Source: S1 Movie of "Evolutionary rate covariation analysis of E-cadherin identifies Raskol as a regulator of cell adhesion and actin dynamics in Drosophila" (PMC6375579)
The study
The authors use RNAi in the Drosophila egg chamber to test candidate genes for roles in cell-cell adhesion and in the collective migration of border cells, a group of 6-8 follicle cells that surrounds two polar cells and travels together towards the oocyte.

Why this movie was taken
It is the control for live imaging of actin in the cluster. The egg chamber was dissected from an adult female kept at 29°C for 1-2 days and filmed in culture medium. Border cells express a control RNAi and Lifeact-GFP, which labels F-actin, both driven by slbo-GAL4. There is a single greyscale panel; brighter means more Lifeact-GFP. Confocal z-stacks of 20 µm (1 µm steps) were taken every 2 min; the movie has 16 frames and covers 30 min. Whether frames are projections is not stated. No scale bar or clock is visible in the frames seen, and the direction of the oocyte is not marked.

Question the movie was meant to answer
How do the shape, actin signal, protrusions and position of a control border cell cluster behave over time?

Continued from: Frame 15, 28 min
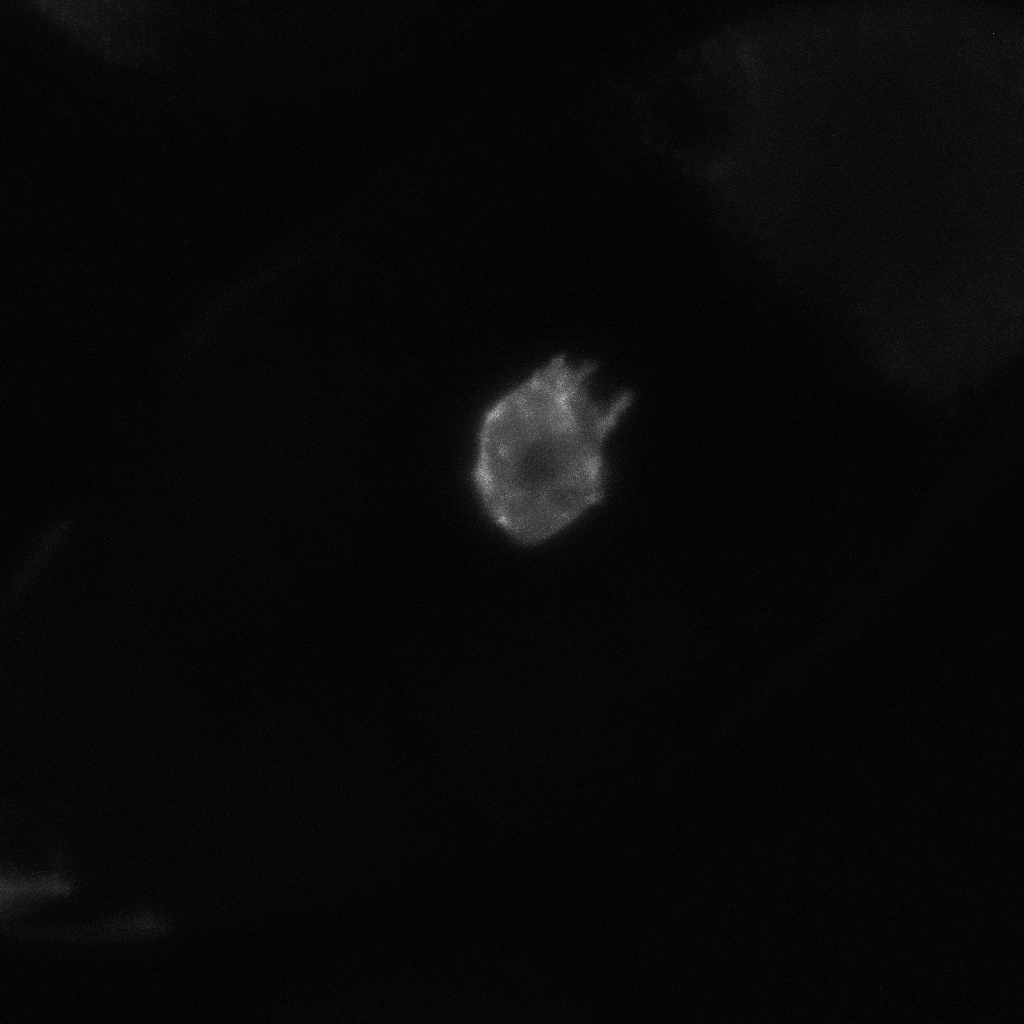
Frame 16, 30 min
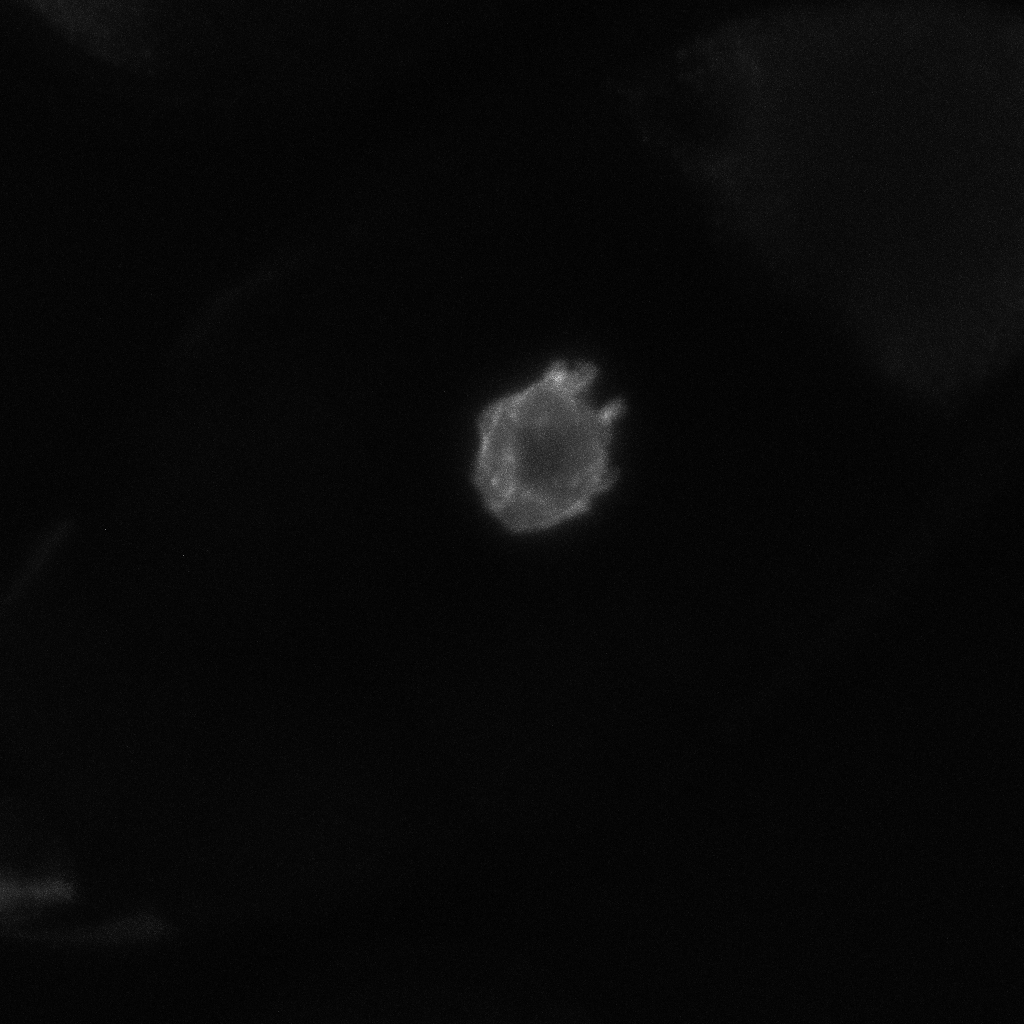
The border cells shorten both front protrusions while the rear draws up again, so the group ends more compact. The two tips of the wedge become blunt, Lifeact-GFP-rich knobs and the straight finger becomes a thick stub. The finger's tip pulls back while its base moves forward, so retraction and filling-in by the body both shorten it. F-actin probably condenses as myosin contracts, as in the collapse at 12 min.

The rear, body centre and dark middle shift toward the presumed oocyte again, by about 3% of a cluster diameter, but the protrusion tips do not, so contraction explains this as well as traction. Actin-lined borders now outline flank and rear cells around a larger dark centre. This fits outer cells wrapping the polar cells, although a nucleus, rotation or a focus change remains possible. Small bumps reappear on the side of the group.

Over 30 min, this control stays cohesive, repeatedly rebuilds protrusions mainly at the front, and advances by about a third of its diameter: early, then hardly at all while its protrusions were short, then again as new ones grew.

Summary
Border cells move as one adherent group. In earlier work, oocyte signals acting through PVR and EGFR promoted Rac-driven actin assembly at the front, E-cadherin provided cohesion and grip on nurse cells [PMC7200163], and myosin kept the group compact. Here a compact cluster starts with one slender front protrusion (0 min). It widens by 4 min as the body moves up to its nearly stationary tip, forks, and gives way to a fan of fingers by 8 min, then collapses to Lifeact-GFP-rich foci by 12 min. A rounded front lobe bulges out with a cleft behind it at 16 min and smooths over by 18 min. Short prongs then regrow, forming two separate protrusions by 24 min, which lengthen by 26–28 min and shorten by 30 min. The outline alternates between smooth, lobed and angular, but no cell separates.

The body advances about a third of its diameter toward the presumed oocyte, more than the tissue drifts. The advance comes in two spells: about two-fifths of it by 8 min, little between 8 and 20 min when the front carries only short fingers or stubs, and about two-fifths again from 20 to 30 min as protrusions regrow. Earlier work described border cell groups switching between protrusive and tight states, with the tight, protrusion-poor state moving slowly [PMC9556596]; the pause here resembles that.

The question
The movie answers this for one cluster. The control stays cohesive while protrusions turn over within minutes, mostly on the presumed oocyte side (0, 8, 24 and 30 min). The first protrusive episode lasts at least 10 min and the second at least 10 min, which is compatible with the roughly 18 min reported for control front protrusions [PMC7200163]. Lifeact-GFP concentrates at protrusion bases, front cortex and apparent cell borders, with a recurrent patch on one side of the group (16, 24 min). Net progress is slow but clear between 0 and 30 min; reshaping makes the short steps less certain, and without a scale bar no speed can be given. The oocyte is inferred from its faint glow and a probable nucleus in its near corner. Depth changes could affect the internal pattern. One cluster also cannot show how much controls vary, and this movie alone cannot show what any adhesion gene does.

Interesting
1. Actin-rich foci remain where fingers collapse, and new protrusions arise nearby (12–24 min). Collapsed sites might seed regrowth, or nurse cell contacts might fix where protrusions form. The sequence is fairly clear, the link uncertain. In earlier work, light-inhibiting Rac at a leading protrusion abolished protrusions and tightened the group [PMC9556596]. Imaging Lifeact with a Rac activity reporter and E-cadherin every 10–15 s, then inhibiting Rac at a collapsed focus, would test whether it seeds the next protrusion.

2. A smooth front lobe appears as protrusions shorten, then is reabsorbed within about 2 min (16–18 min). This could be a pressure-driven bulge where cortical tension is uneven, or a cell turning into view. Confidence is low. Membrane and myosin reporters with single-cell labels would separate these, and laser cuts would measure tension.

3. The body gains ground while front tips hold their place or pull back (2–6 and 28–30 min). The early case is the clearer: the body and rear move up while the tip stays almost still. Retraction against anchored tips may pull the body, although rounding could contribute. Confidence is moderate for the early spell and low for the late one. Tracking nuclei against nurse cell landmarks in many clusters, with and without acute myosin inhibition, would test the coupling.

